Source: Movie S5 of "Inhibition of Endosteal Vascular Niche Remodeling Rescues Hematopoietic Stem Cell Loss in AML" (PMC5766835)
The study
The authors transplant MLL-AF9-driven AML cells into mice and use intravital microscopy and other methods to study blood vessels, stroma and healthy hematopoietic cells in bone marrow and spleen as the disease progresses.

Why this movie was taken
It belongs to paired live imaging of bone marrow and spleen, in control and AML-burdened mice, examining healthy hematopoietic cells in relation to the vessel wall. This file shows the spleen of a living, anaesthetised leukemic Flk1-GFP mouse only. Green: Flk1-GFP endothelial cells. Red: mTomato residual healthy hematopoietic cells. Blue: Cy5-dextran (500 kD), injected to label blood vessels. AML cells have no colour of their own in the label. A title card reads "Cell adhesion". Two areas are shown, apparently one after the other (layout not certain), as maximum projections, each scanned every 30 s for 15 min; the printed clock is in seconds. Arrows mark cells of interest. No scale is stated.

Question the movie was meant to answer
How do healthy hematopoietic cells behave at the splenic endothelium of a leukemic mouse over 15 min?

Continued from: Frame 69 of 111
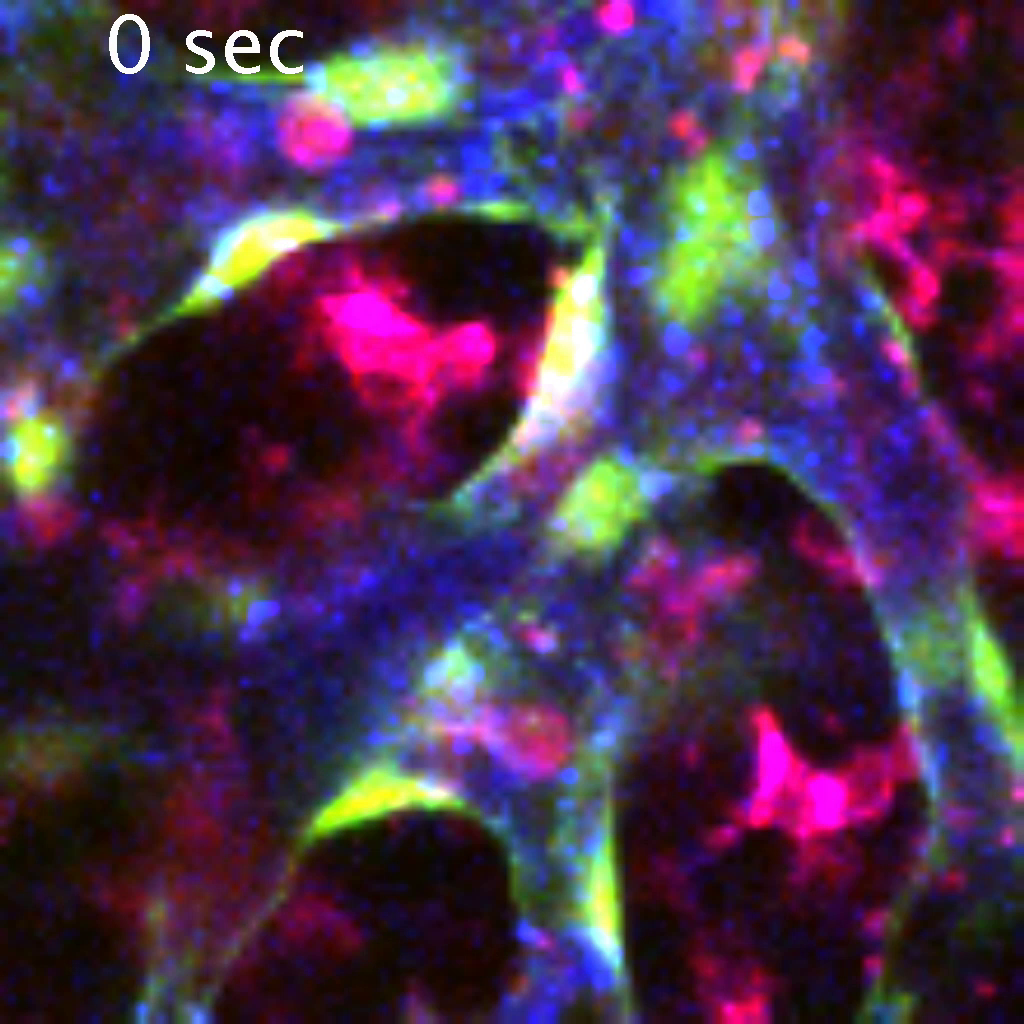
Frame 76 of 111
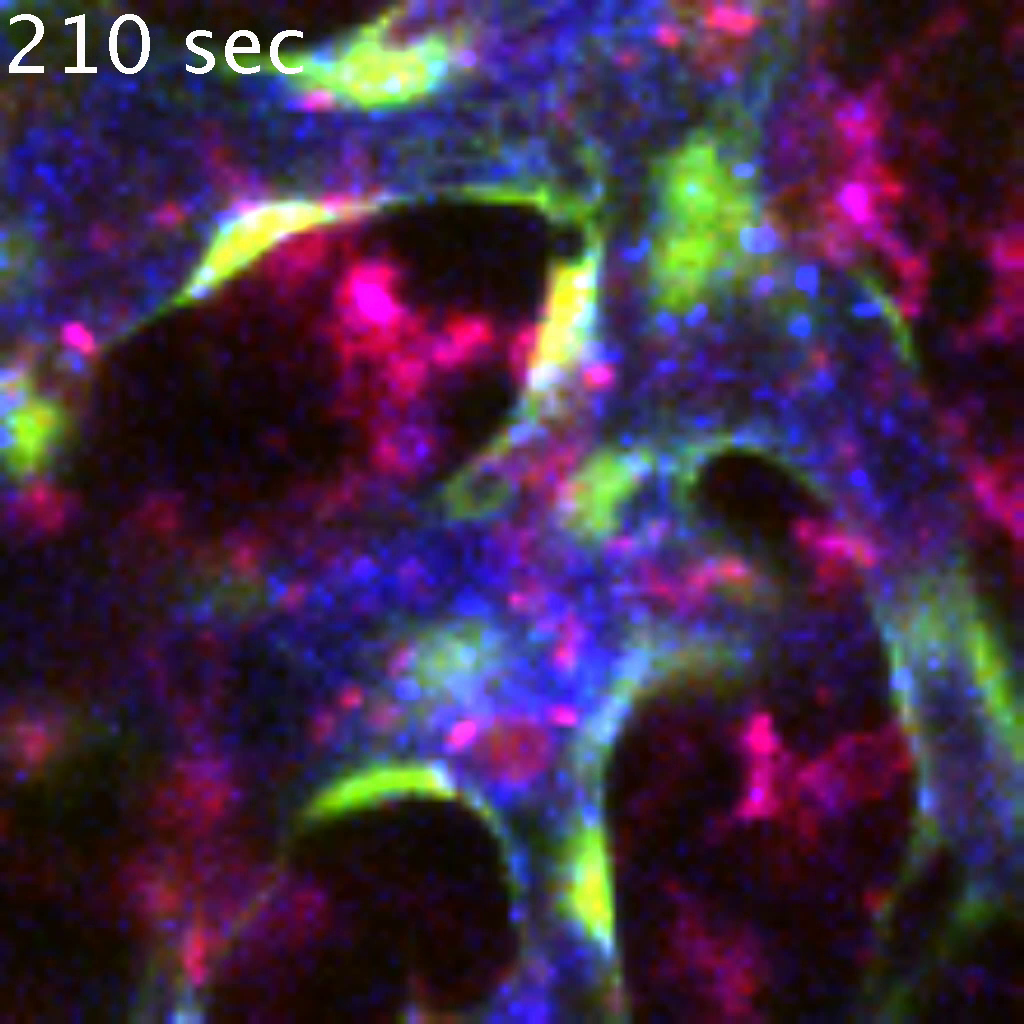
The two candidates part ways, and neither yet crawls convincingly. The upper mTomato cell leaves its endothelial contact within 30 s, moves less by 60 s and is gone by 120 s, staying round; this fits brief tethering, rolling or slow drift better than polarised crawling. The cell above the smaller island remains for 210 s, creeping toward the island's crest by less than one cell diameter. Part of that shift is shared with the surrounding tissue, so attachment is likelier than travel. Its apparent extension fades by 150 s, leaving a rounded body: it either retracted a process or had a separate small body beside it.

Flow continues around it: a large mTomato cell in the upper channel at 150 s is gone by 180 s, while a chain of platelet-sized bodies near the resident at 180 s has dispersed by 210 s. This chain was probably a transient cluster, not a stable aggregate.

The macrophage-like cell in the larger island loses its bright lobe while the nearby wall sharpens, so a focal shift may explain that apparent retraction.

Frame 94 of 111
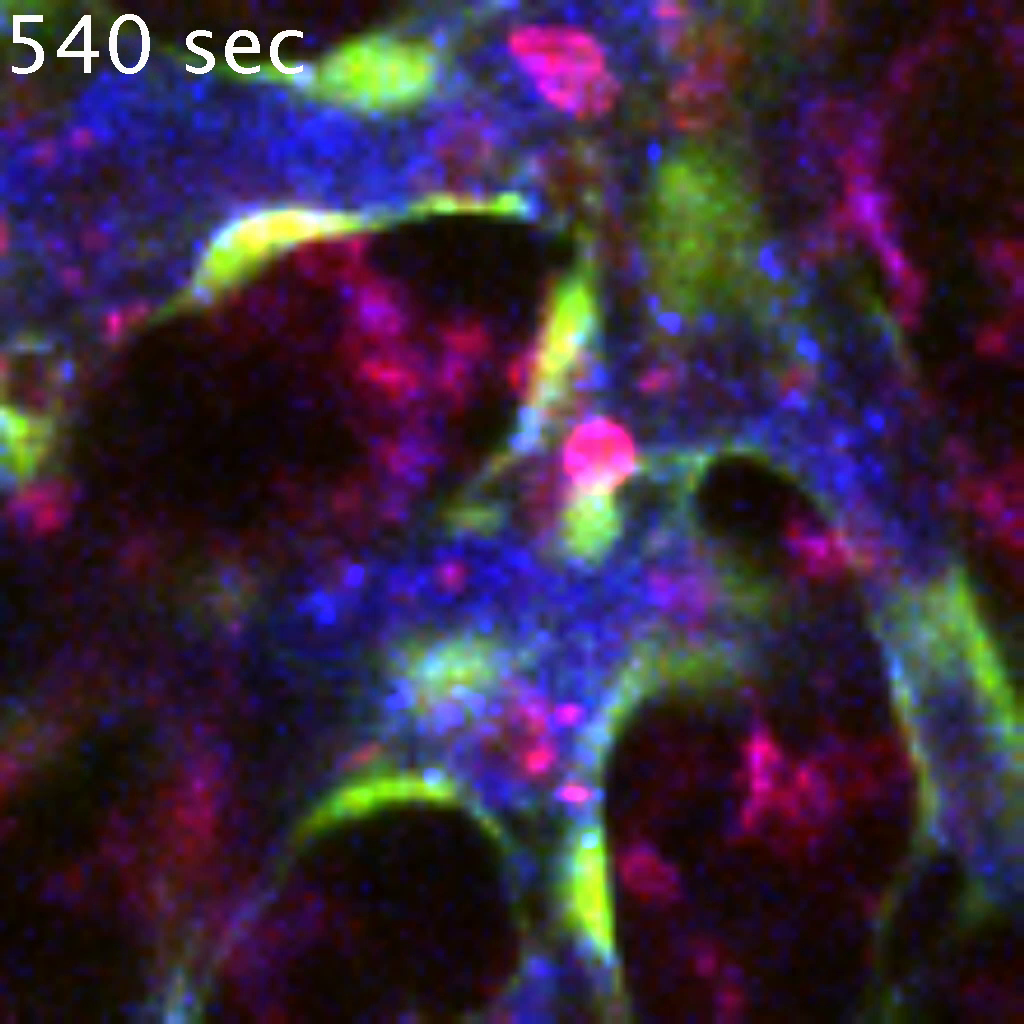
A healthy cell has just been caught on the channel endothelium, the likely starting point for crawling. The round mTomato cell is absent at 480 s, sits against a thick Flk1-GFP cell body where channels join at 510 s, when the authors mark "Adhesion", and is still there at 540 s. It has shifted by roughly a third of its diameter relative to that endothelial cell, so it may be rolling to a stop or beginning to crawl. Two scans cannot decide, and it has not elongated. mTomato material also lay over this endothelial body at 240 and 270 s before clearing by 300 s, so the junction may be a favoured stopping place, perhaps through slower flow or local adhesion molecules, which are unlabelled.

Healthy-cell traffic is pulsed: large cells appear at 240 s, almost none at 300–360 s, and several from 390 s onward. One on the crest of the neighbouring island at 390 s is gone by 420 s, and a bright cell stays in the central channel from 450 to 480 s but is gone by 510 s, a brief stop.

Beside the catching endothelial body, the Flk1-GFP lining arches around a rounded, dim pocket, clearest from about 330 to 450 s and less distinct by 510 s. It resembles the first area's bulge; an unlabelled cell may be lodged there, though endothelial reshaping or projection could look similar.

The dimmer resident above the smaller island remains recognisable at 510 s, but small bright bodies partly obscure it at 540 s.

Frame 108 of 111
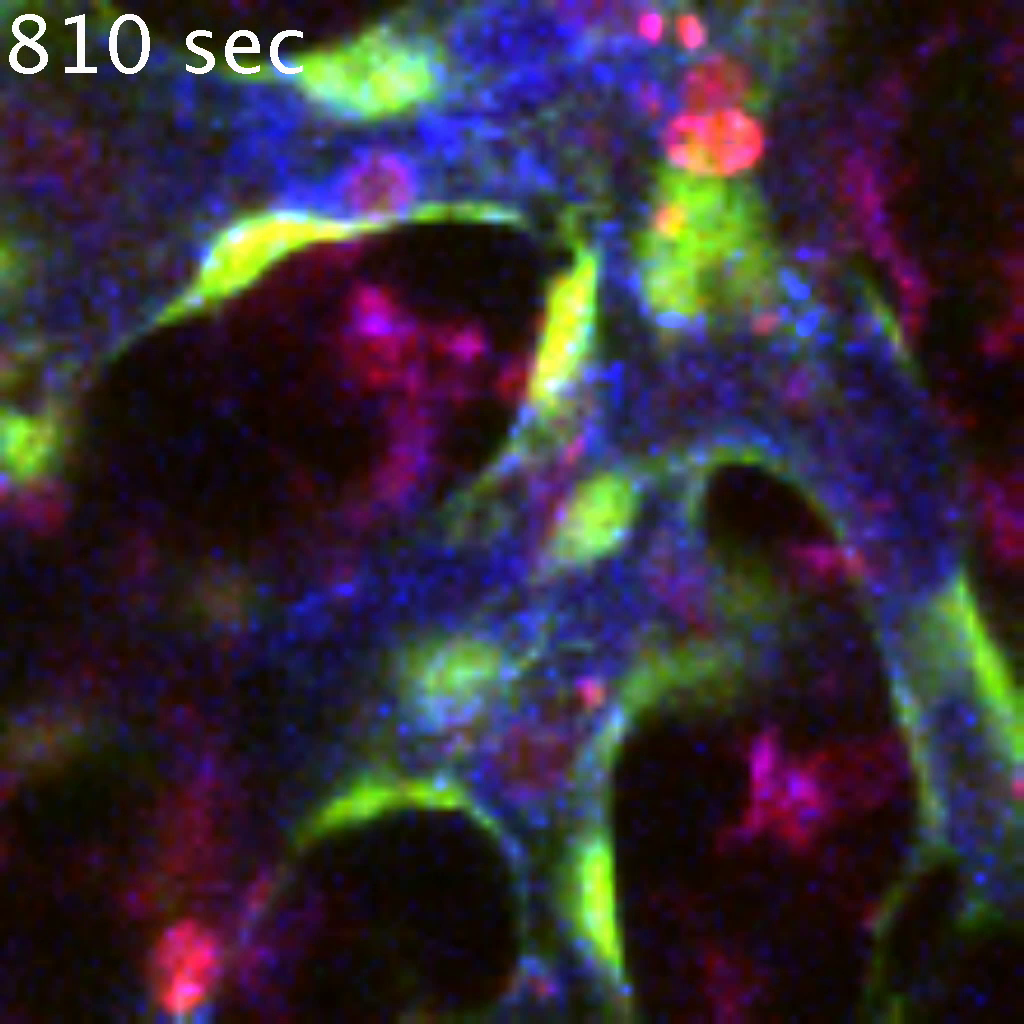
The caught healthy cell creeps along the endothelium in uneven steps and then is lost. From 540 to 750 s it travels about three of its own diameters, sliding round the thick Flk1-GFP cell body and then leaving it toward the next. Its pace is stop-and-go: about three quarters of a diameter by 570 s, much shorter steps alongside the endothelial body, a longer step to 690 s, almost none to 720 s, then another long one. At 780 s it is gone, after the authors mark "Detachment" at 750 s.

If the cell is 8–10 µm wide, it averages roughly 7–9 µm/min, close to the 10 µm/min of neutrophils crawling in inflamed muscle venules (PMC4007766) and far slower than typical selectin-mediated rolling. The pauses fit bonds being made and released better than steady drift. The cell stays mainly round, but at 690 and 720 s a small mTomato point faces back toward the endothelial body it left, possibly a trailing uropod or tether. Its mid-channel contact is not clear, so slow drift is not excluded. It dims abruptly between 720 and 750 s, so it was probably already moving out of the imaged depth; bond loss under flow is a likely cause.

A second bright mTomato cell lies beside it at 570 s and is gone by 600 s. Another healthy cell, beside the upper channel's endothelial body at 660 s, moves toward the larger island's lining, settles there by 750 s and remains at 810 s, a likely new adhesion. The resident above the smaller island is faintly visible again, so it had probably not detached.

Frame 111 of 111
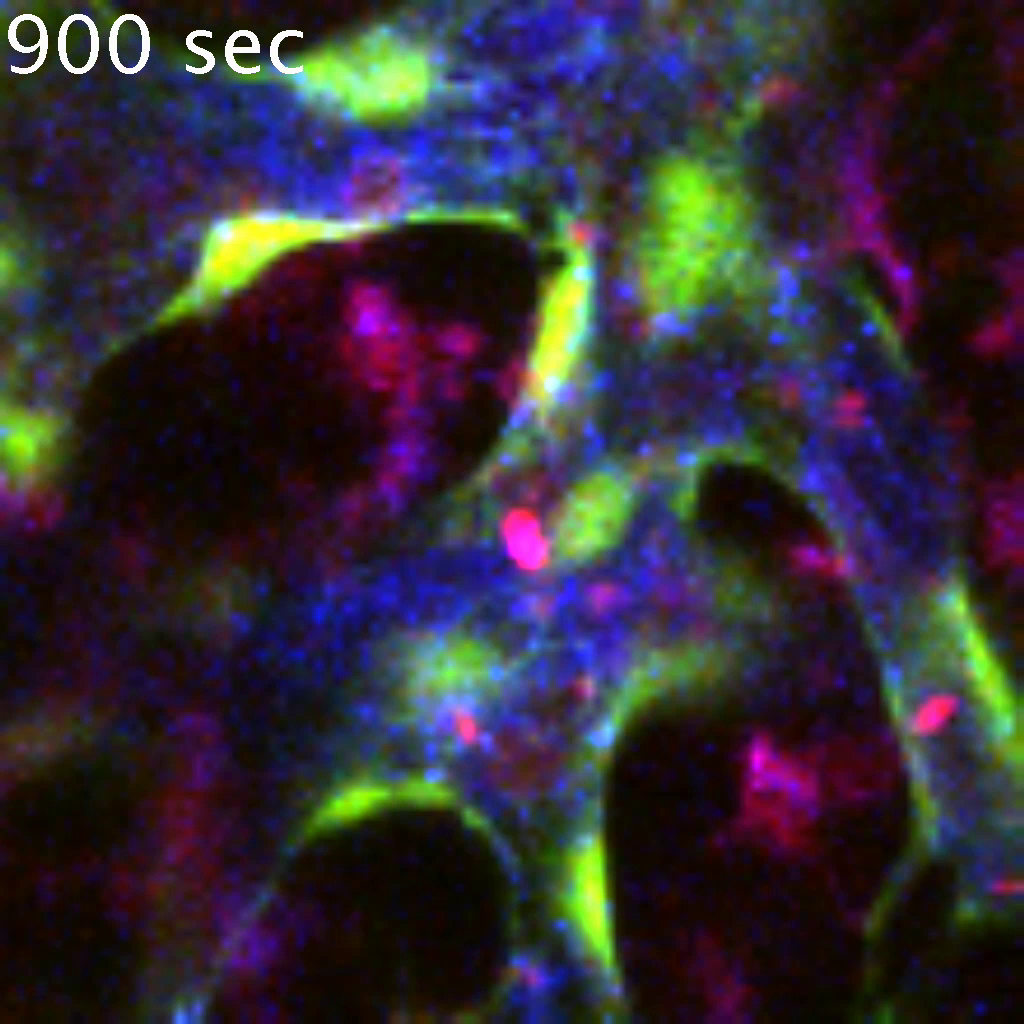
Healthy cells still both hold to and pass over the endothelium of the leukemic spleen as the recording ends. The dim round mTomato cell on the larger island's lining keeps its place from 810 to 900 s, fading slightly, probably in part through bleaching. Having now stayed about 150 s since it settled there by 750 s, it strengthens the case for a new adhesion, probably integrin-mediated. The resident above the smaller island also remains faintly recognisable.

Brighter cells are the contrast. A group overlapping the thick endothelial body in the upper channel shifts by 840 s and is gone by 870 s, when two cells appear close to the same junction endothelial body that caught the crawler; by 900 s one compact bright body lies there. They could be the same cells carried onward, but 30 s scans cannot link them. Their arrival supports the idea that this junction repeatedly stops cells, though it may simply lie on the main flow path, and their turnover shows that the channels remain open around the attached cells.

Dextran stays mostly luminal, and no healthy cell is clearly seen crossing the wall. This movie alone cannot show whether leukemia causes the adhesion; that needs the control spleen.

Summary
The leukemic spleen passes blood through branching vessels, probably venous channels of the red pulp, whose Flk1-GFP endothelium retains most of the large dextran, with macrophage-like cells behind it. Attached healthy cells resist that flow, probably through integrins, which are not labelled.

In the first area, one round mTomato cell kept its place beside the same endothelium from 0 to 900 s, while platelet-sized bodies and brighter whole cells came and went, so stagnant blood is a poor explanation.

In the second area, a cell above a smaller tissue island crept less than one diameter by 210 s and remained faintly recognisable at 900 s, though partly obscured at 540 s. Another cell arrived between 480 and 510 s, moved about three diameters in stop-and-go steps from 540 to 750 s and was gone by 780 s, which the authors mark as adhesion and detachment under the title crawling. A further round cell, first seen at 660 s, settled at the larger island's lining by 750 s and was still there at 900 s. No cell clearly crossed the wall.

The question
Partly answered. Healthy cells at this endothelium show different behaviours: prolonged arrest, slow travel followed by release, and rapid passage. Static adhesion is the strongest result, with the arrowed cell in place from frame 21 through frames 35 and 49 to 58. Crawling is plausible: frames 94 to 108 include uneven, connected steps averaging a little under one diameter per minute, a pause, and a small trailing point at 690–720 s. The cell stayed mainly round, however, and its wall contact was unclear in projection, so slow drift remains possible. The later cell at the larger island (frames 98–111) probably adhered. Few cells, 30 s scans and no control in this file prevent estimates of frequency or a conclusion that leukemia causes these behaviours.

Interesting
1. The longest-staying cells are dim and round, whereas many passing cells are bright. The first area's resident lost about half its mTomato signal, as did stationary tissue cells, while Flk1-GFP held steady, so bleaching explains much of this. It already looked dimmer than passing cells at 120 s, so a lineage or depth difference remains possible. Confidence is moderate for bleaching and low for lineage. Lineage and Kit antibodies with full z-stacks would test this, and blocking VLA-4 or LFA-1 would test the bonds.

2. Traffic is pulsed. In the first area platelet-sized bodies vary from scan to scan, being scarce at 750, 810 and 840 s and numerous at 900 s; in the second, large healthy cells appear at 240 s, nearly vanish at 300–360 s and return from 390 s. Splenic flow may be intermittent, which could set when cells arrest. Confidence is moderate for the fluctuation and low for its cause, since focus could drift. CD41 or GPIb labelling with fast line scans would measure platelets and flow.

3. One endothelial body at a channel junction was visited at 240–270 s, from 510 s by the crawler, and at 870–900 s, so it may be a favoured stopping site. An endothelial pocket forms beside it, as one does at the first area's branch corner, perhaps around an unlabelled cell. Confidence is low. ICAM-1 and VCAM-1 staining and labelled AML cells would test both ideas.

4. A macrophage-like cell's part inside the lumen largely withdrew by 150 s, possibly after sampling blood or capturing particles. Confidence is low because of projection and focal shift. F4/80 labelling, labelled particles and faster three-dimensional imaging would show whether it probes and engulfs.

